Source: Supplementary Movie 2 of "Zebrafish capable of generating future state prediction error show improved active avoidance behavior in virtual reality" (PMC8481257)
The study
The authors fix the head of adult zebrafish, surround the fish with screens whose scenery responds to tail beats, train it to avoid electric shocks according to wall colour, and record calcium activity in the telencephalon by two-photon microscopy.

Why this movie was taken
It documents the preparation. It is a single colour view of a tethered fish from above, focused on the telencephalic region. Fish in the study were over 6 months old, in a pigment-deficient background (nacre or casper), and carried G-CaMP7 in excitatory neurons (camk2a and vglut2a drivers); this movie is an ordinary view of the head, not a calcium recording. In the preparation, skin over the telencephalon and tectum is removed, the skull is left closed, and a U-shaped metal piece is fixed to the skull with dental bond and cement. The clear tubing at the mouth is not identified in the caption. Which background this fish has, whether it is still anaesthetised, frame timing and scale are not stated.

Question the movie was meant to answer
What can be seen of the head and telencephalic region in the tethered fish, and which parts, if any, move?

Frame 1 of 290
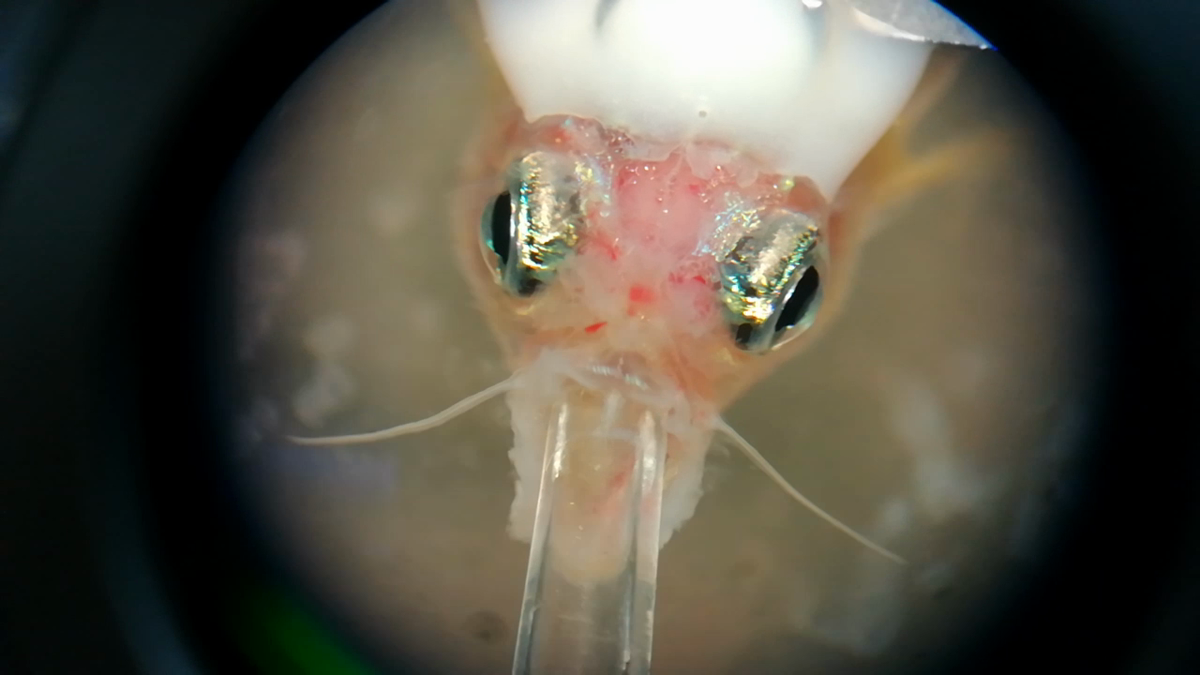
This is the head of an adult zebrafish from above, held so that the brain can be imaged while the tail, in the experiments, drives the virtual scenery. The telencephalon lies beneath the thin skull roof around the level of the eyes. Its everted pallium, which in teleosts contributes to learning and avoidance, lies dorsally, so two-photon light can reach G-CaMP7 in its excitatory neurons through closed bone. The experiment will ask how that activity changes as the fish learns which wall colour predicts shock.

Here the skull roof between the eyes is pale pink and largely free of dark melanophores, which helps optical access. Red patches mark blood in vessels or small surgical bleeds; one frame cannot separate them. White cement covers the head behind the eyes, consistent with the fixation described. The irises are strongly reflective, so iridophores persist there; this favours nacre over casper, which generally lacks them, but does not prove it. The dark pupils face sideways, as expected for panoramic vision.

Clear tubing encloses the mouth, possibly to deliver water or anaesthetic to the gills. Two long maxillary barbels, sensory appendages, extend freely on either side. A still cannot show whether the fish is breathing, awake or moving its eyes.

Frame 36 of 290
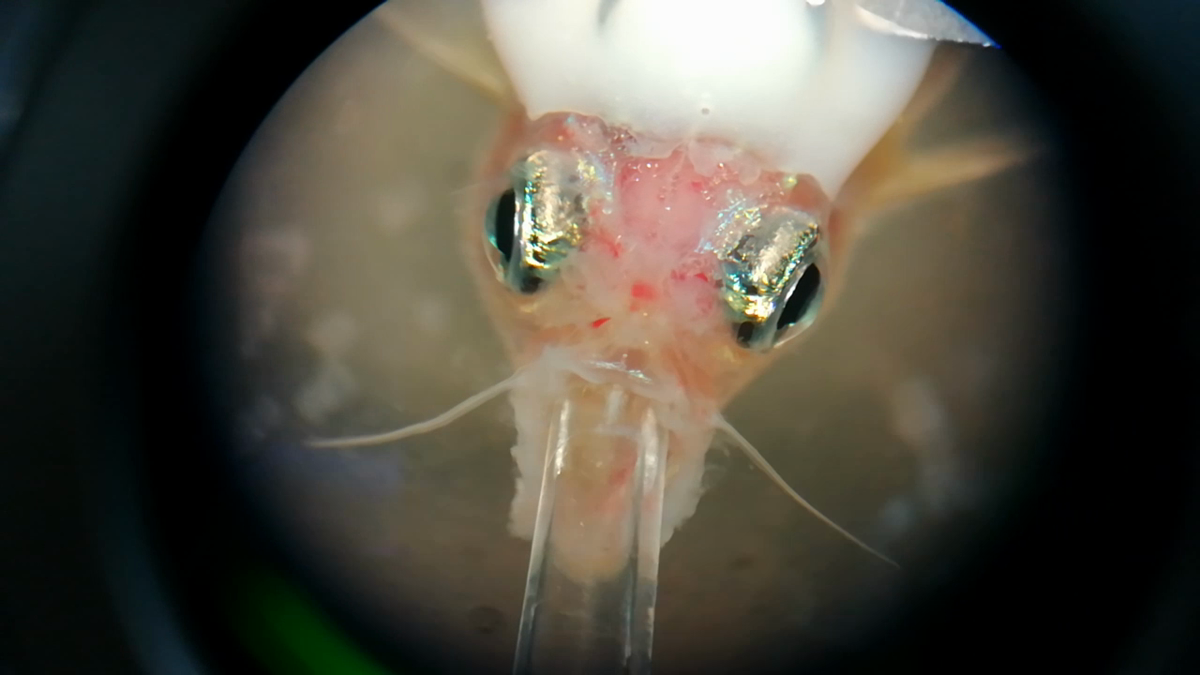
The fish is stroking its pectoral fins and ventilating its gills, while its skull stays fixed. The more visible fin swings forward early on as a narrow blade, returns within about five frames, makes a second, smaller dip and then settles into a held blade. After each stroke the opposite fin swings out beside the cement about four frames later, brighter the first time, so motor pools on both sides fire with a lag. Deep anaesthesia is therefore unlikely, though sedation or reflex movement remains possible.

The soft cheeks beside the eyes widen and narrow about seven times, one breath every four to five frames, and the barbels swing with them. This fits the buccal and opercular pump, which in fish is driven by a hindbrain rhythm and draws water over the gills; flow from the tubing could contribute. The rhythm does not change when the fins come to rest. The barbels are probably carried by the moving face rather than actively swept.

Between the eyes, the skull roof holds its place relative to the cement, and its blood-coloured patches do not visibly spread, arguing against brisk bleeding. Neither eye clearly rotates. Rigid bone therefore appears to shield the telencephalic region from movement that the soft tissues still permit.

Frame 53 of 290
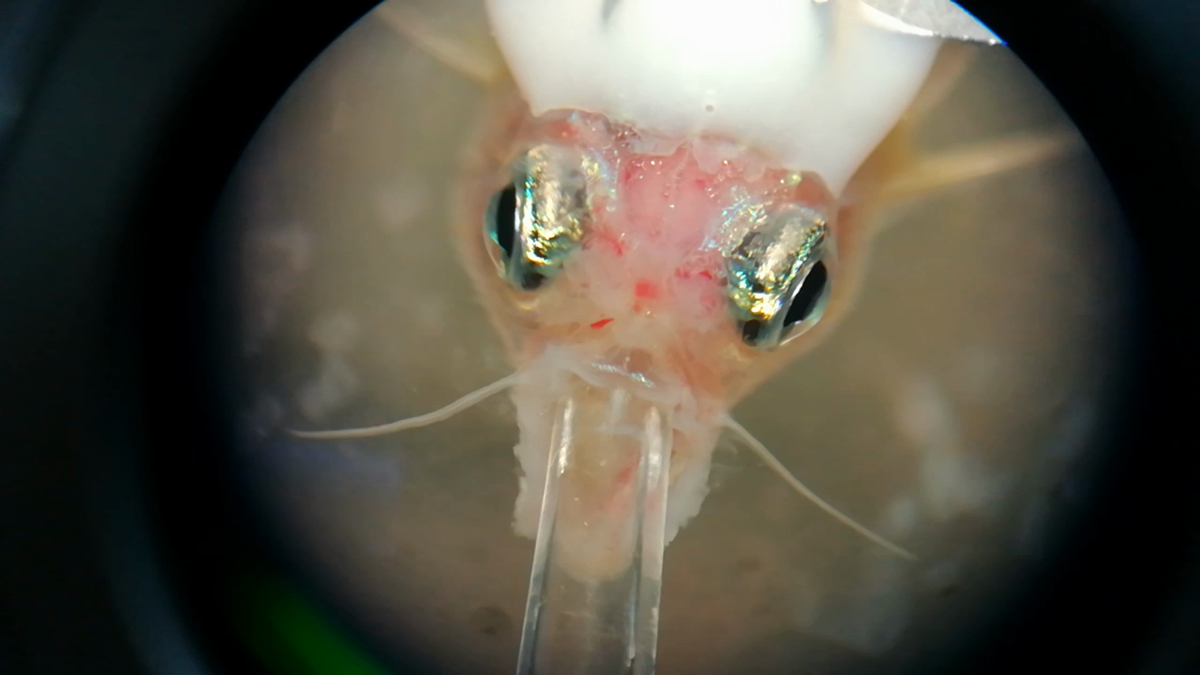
The fish keeps ventilating, and the link between its face and barbels is now clearer. Both cheeks swell and draw in nearly four times at an even spacing, and the barbel tips move outward with each swelling and back as the cheeks narrow. In cyprinids the maxillary barbels sit at the corners of the upper jaw, so the jaw and cheek skeleton probably carries them passively during the buccal and opercular pump. The repetition favours a hindbrain breathing rhythm over steady tubing flow, though pulsed delivery could still contribute.

The more visible pectoral fin stays held out, with only small changes in its outline. Part of its apparent lengthening comes from the lit field widening, so this interval adds little evidence for active fin beating or wakefulness.

The skull roof, its blood-coloured patches and both eyes keep their positions relative to the cement. Breathing therefore flexes the face without visibly shifting the bone over the telencephalon; movement too small for this view remains possible.

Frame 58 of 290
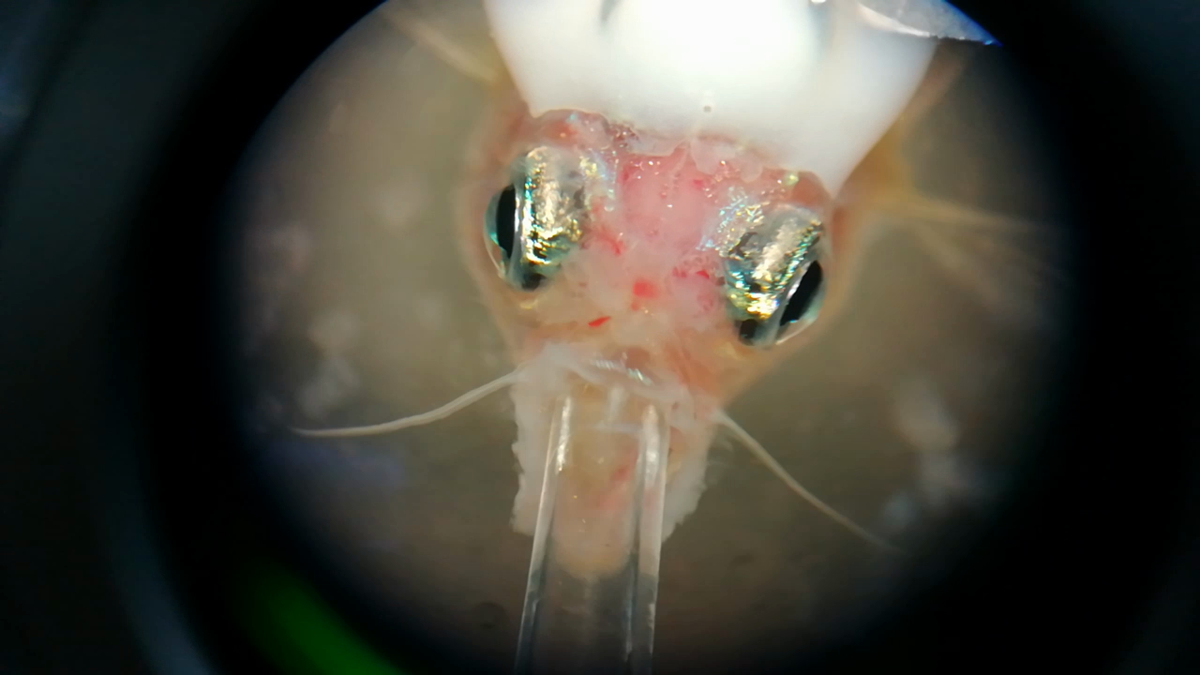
The fish now swings its more visible pectoral fin forward and opens it, the clearest active movement so far. The fin starts as a narrow blade held out beside the cement, then blurs as it sweeps toward the head, and ends fanned with separate rays visible. Abductor muscles at the fin base probably pull the rays forward, driven by motor neurons at the hindbrain and spinal cord junction. Free-swimming fish use such strokes to brake, turn or hold position. The other fin is mostly out of view and changes little, so a one-sided stroke cannot be confirmed.

The cheeks swell once during the sweep and then draw in, with the barbels following, while the fin keeps going forward. Ventilation therefore does not simply push the fin. This strengthens the case against deep anaesthesia, though a reflex under light sedation remains possible.

The skull roof and its blood-coloured patches stay fixed to the cement. The eye on the fin's side shifts slightly, probably carried by the cheek.

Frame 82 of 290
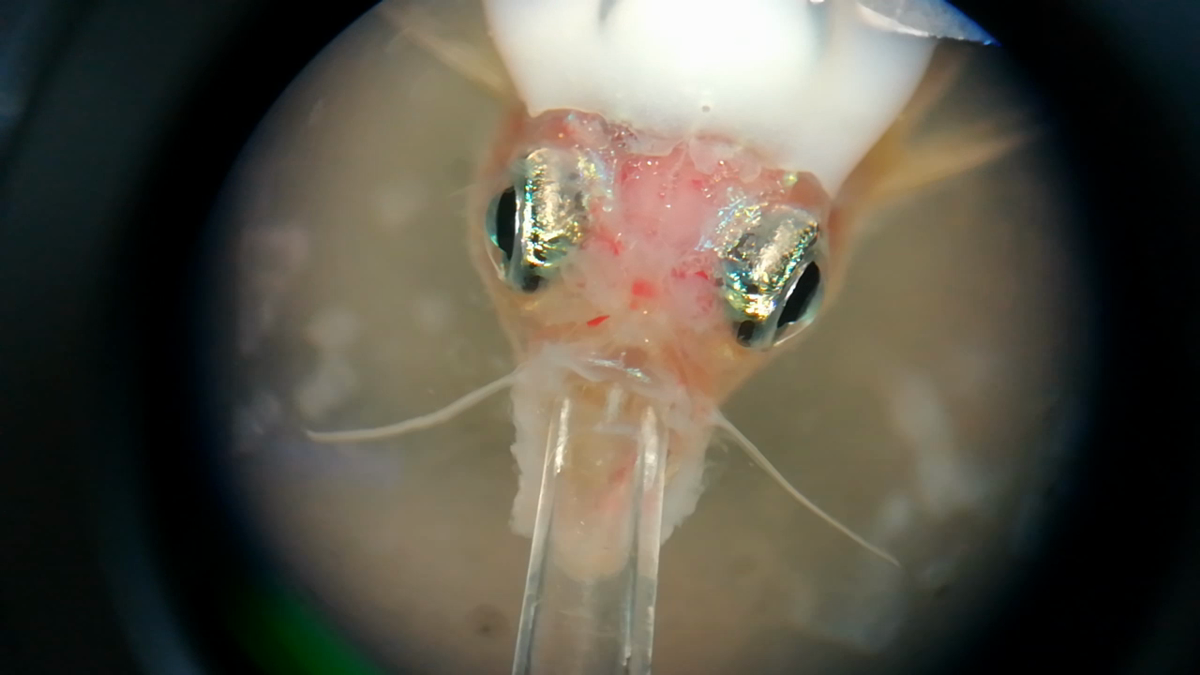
The fish ends its pectoral stroke quickly and then holds still. The fan folds back into a narrow blade within about four frames and stays there, with only small shifts, so this was a brief stroke rather than sustained beating. Adductor muscles at the fin base probably drew the rays together, although elastic recoil and water drag could help. As this fin folds, the opposite one swings out and brightens beside the cement for about three frames, so the stroke is probably two-sided with a lag, although most of that fin is hidden. A single paired stroke cannot separate a wakeful adjustment from a reflex under light sedation.

Ventilation continues while the fins are held: the cheeks swell and narrow five times at an unchanged spacing, and the barbels spread and draw back with them. Several breaths in a row therefore pass without a matching fin stroke, supporting separate motor control.

The skull roof over the telencephalic region shows no visible displacement through either movement, its blood-coloured patches do not spread, and neither eye clearly rotates.

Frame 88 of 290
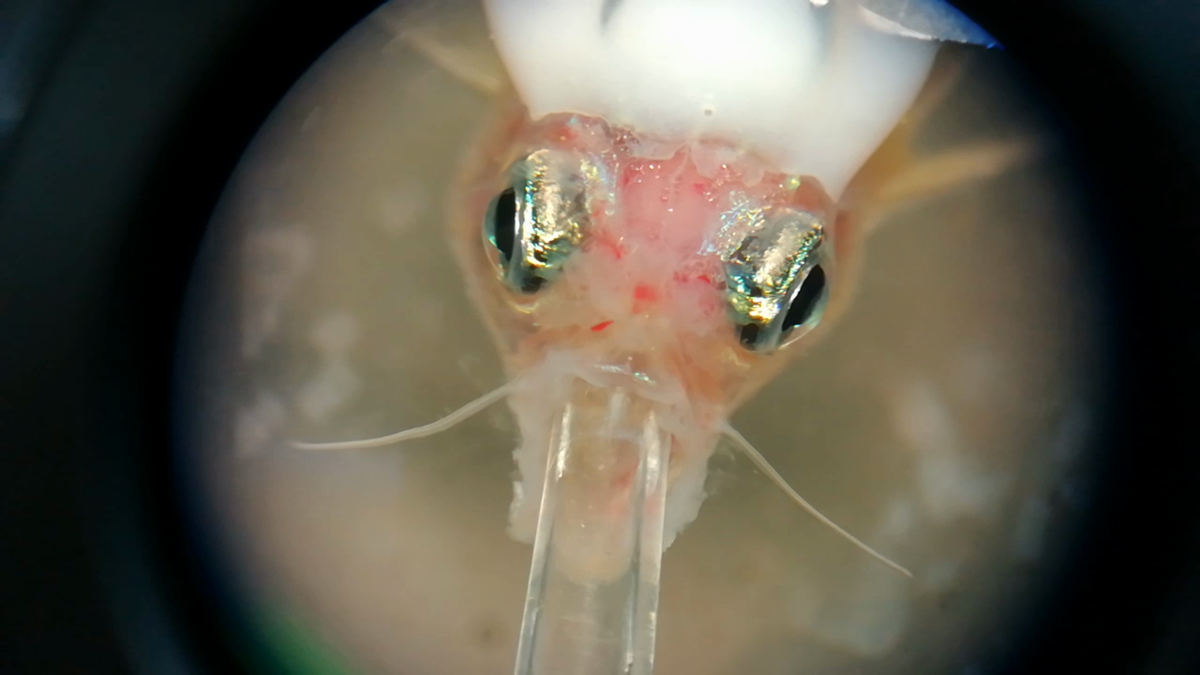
The fish takes about one and a half breaths, and the close succession of frames now resolves the cycle. The cheeks swell to a brief hold, draw in, then swell again by the end. Both barbel tips go out, back and out in the same order, as expected if the jaw and cheek skeleton carries them. In teleosts, levator and dilator muscles spread the cheek and gill covers to draw water in, and adductors then squeeze it across the gills. The spacing resembles the earlier breaths, supporting a steady hindbrain rhythm, although pulsed tubing flow remains possible and the rate cannot be calculated without frame timing.

The eyes seem to move very slightly outward with the swollen cheeks without rotating, probably because the orbit's soft floor and wall flex. The pectoral fin stays held out without another stroke. The skull roof over the telencephalic region keeps its place relative to the cement, so breathing still does not visibly displace it.

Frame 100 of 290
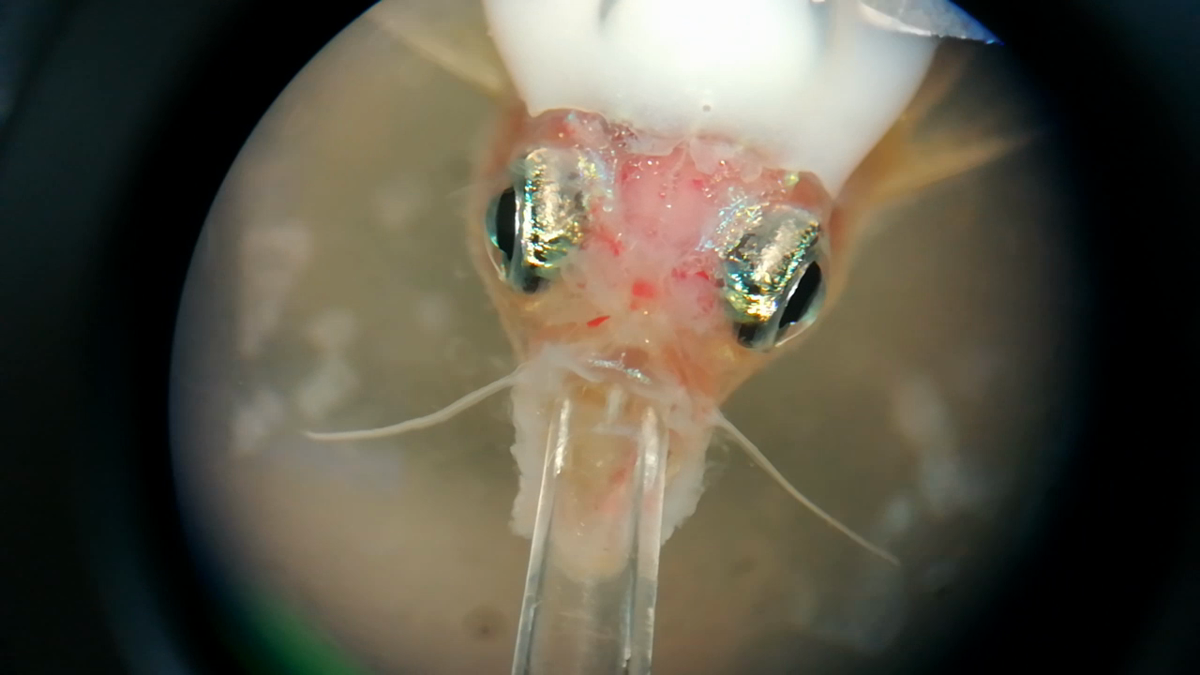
The fish makes a second brief fanned stroke, again without moving its skull. The more visible fin begins as a narrow blade, blurs and broadens as it swings forward, then opens into a fan reaching level with the eye. It folds back quickly and returns to a narrow blade held slightly farther back. Abductors probably drove the sweep and adductors the return. Its recurrence makes a single chance twitch less likely, but still cannot separate waking adjustment from a repeated reflex under light sedation.

The cheeks narrow and swell through about two and a half breaths, with the barbels following. The fin opens fully while the cheeks are swelling, whereas in the earlier fanned stroke it did so as they began to draw in, so the fin does not open at a fixed breathing phase. The next breath brings no stroke, so ventilation alone is not sufficient.

The telencephalic skull roof stays with the cement, and neither eye clearly rotates.

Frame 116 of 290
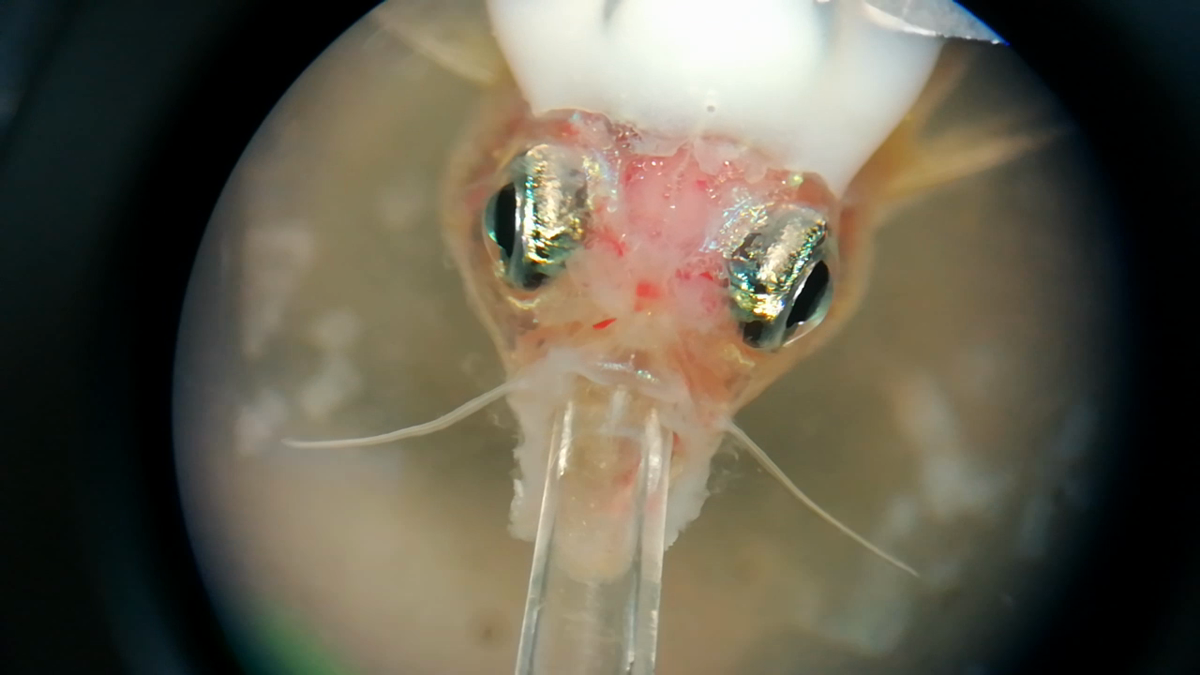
The fish breathes without another pectoral stroke, so the hindbrain ventilatory rhythm again runs without recruiting an obvious fin movement. The cheeks swell and narrow through about three and a half evenly spaced breaths of much the same depth, ending wide, and the barbels follow each time. Such constancy with both fins at rest is what a self-sustained respiratory rhythm would produce, although evenly pulsed flow from the tubing would look similar.

At full expansion, thin tissue flares beside and behind both eyes, probably the cheek and gill-cover wall moving outward as the chamber fills. This broad, two-sided expansion fits the buccal and opercular pump better than motion of the jaw alone, though it does not exclude a contribution from the tubing.

The skull roof, cement and tubing shift slightly together at the end, so the whole mount or view moved; the bone over the telencephalon does not visibly slip within its fixation. Neither eye clearly rotates, and the blood-coloured patches do not spread.

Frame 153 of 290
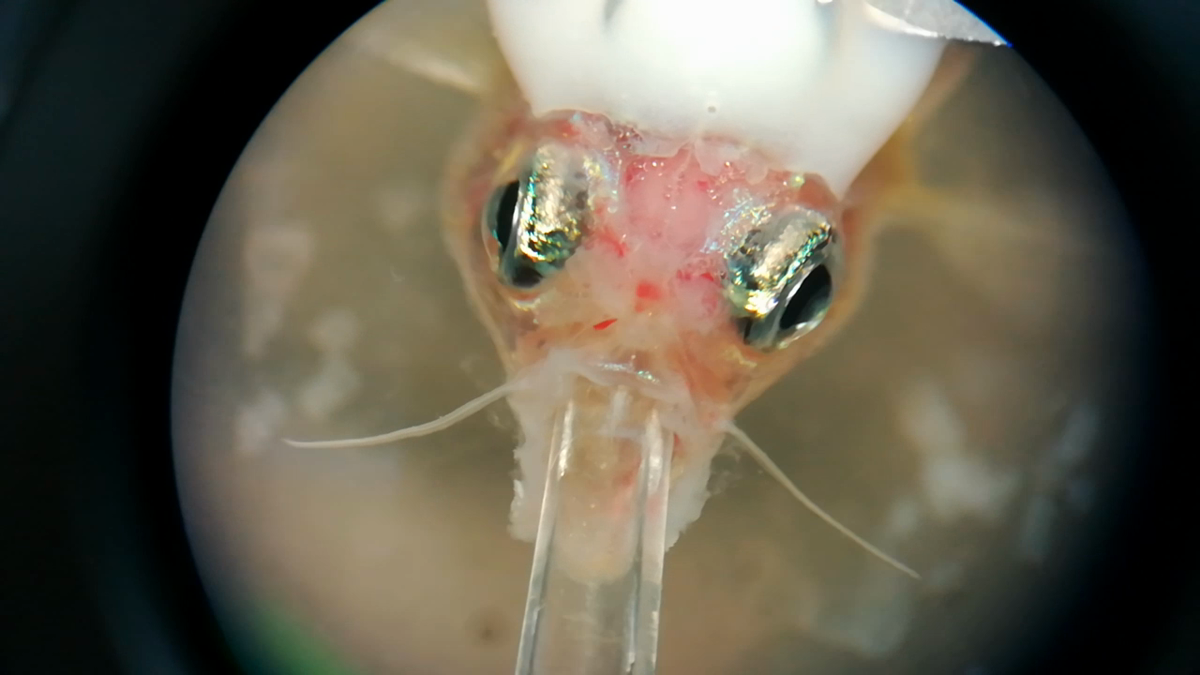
After about eight breaths with its fins at rest, the fish makes a fast movement of both eyes and launches another pectoral stroke almost together. Within about two frames the eye on the visible fin's side turns toward the nose by roughly 5° and the other turns toward the tail by roughly 8°, both in the same rotational sense, so more dark pupil is exposed on the fin's side and less on the other. The iris texture smears in mid-turn while the skull beside it stays sharp and still, so this is a conjugate saccade rather than flexing of the orbits by breathing. In zebrafish larvae, hindbrain burst neurons drive such paired turns (PMC5050213); the same is likely here.

The more visible fin stays a narrow blade until the saccade, then sweeps forward into a blurred fan reaching toward eye level, fitting abductor activity. The opposite fin brightens and swings out beside the cement, so the stroke is probably two-sided. The coincidence suggests a shared motor command, but one event cannot establish that.

The cheeks and barbels keep their regular spacing throughout, and the stroke begins during one swelling of many, so breathing does not trigger it. The telencephalic skull roof stays aligned with the cement, and its blood-coloured patches do not spread.

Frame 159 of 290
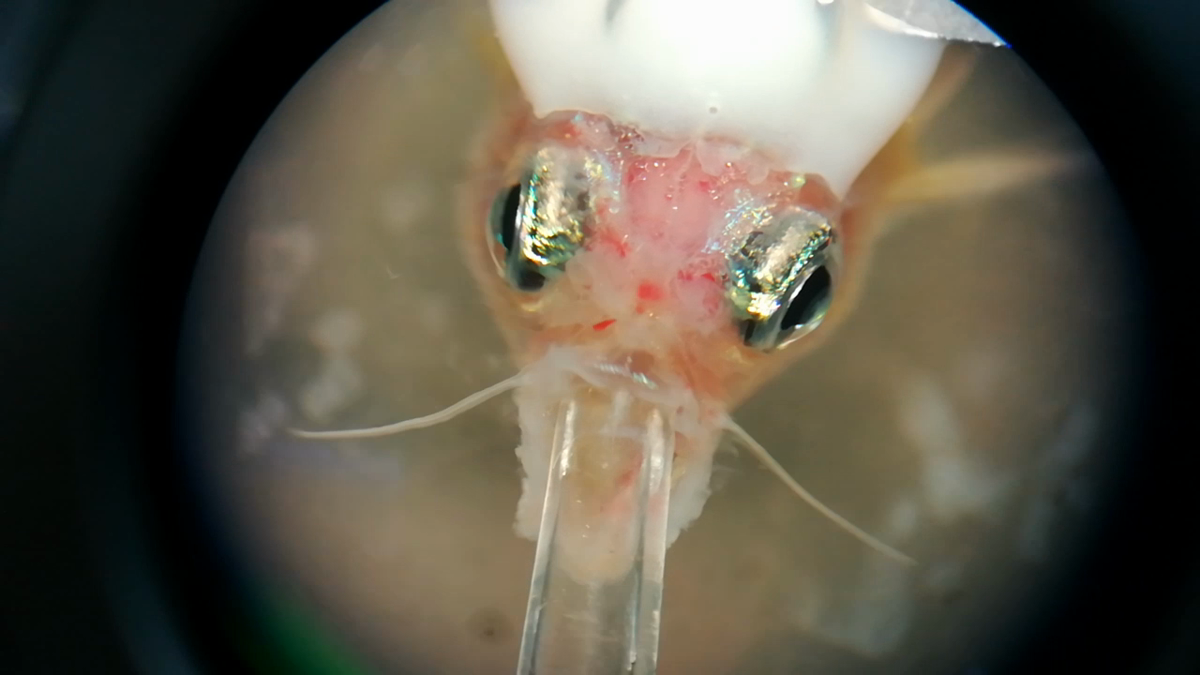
The fish completes this pectoral stroke, and it is two-sided. The more visible fin reaches its full fan one frame after the sweep, then narrows and swings back to a blade within about three frames, probably as the adductors close the rays. The opposite fin stands out from the cement during the same stroke, brightens, then turns and withdraws two to three frames later. Motor pools on both sides therefore probably fired together with a small lag, making a local twitch at one fin base less likely, though a bilateral reflex under light sedation remains possible.

The cheeks draw in, swell again and begin to narrow, with the barbels following. The fullest fan falls at the peak of a swelling; the earlier fans opened at other moments of the breath, so no breathing-fin coupling is established.

Both eyes hold most of their new position after the fins fold, slipping back only a degree or two. A held position after a fast turn is what tonic drive from an oculomotor integrator would give, so the eye change is not simply a passive jolt from the stroke. The telencephalic skull roof stays fixed to the cement.

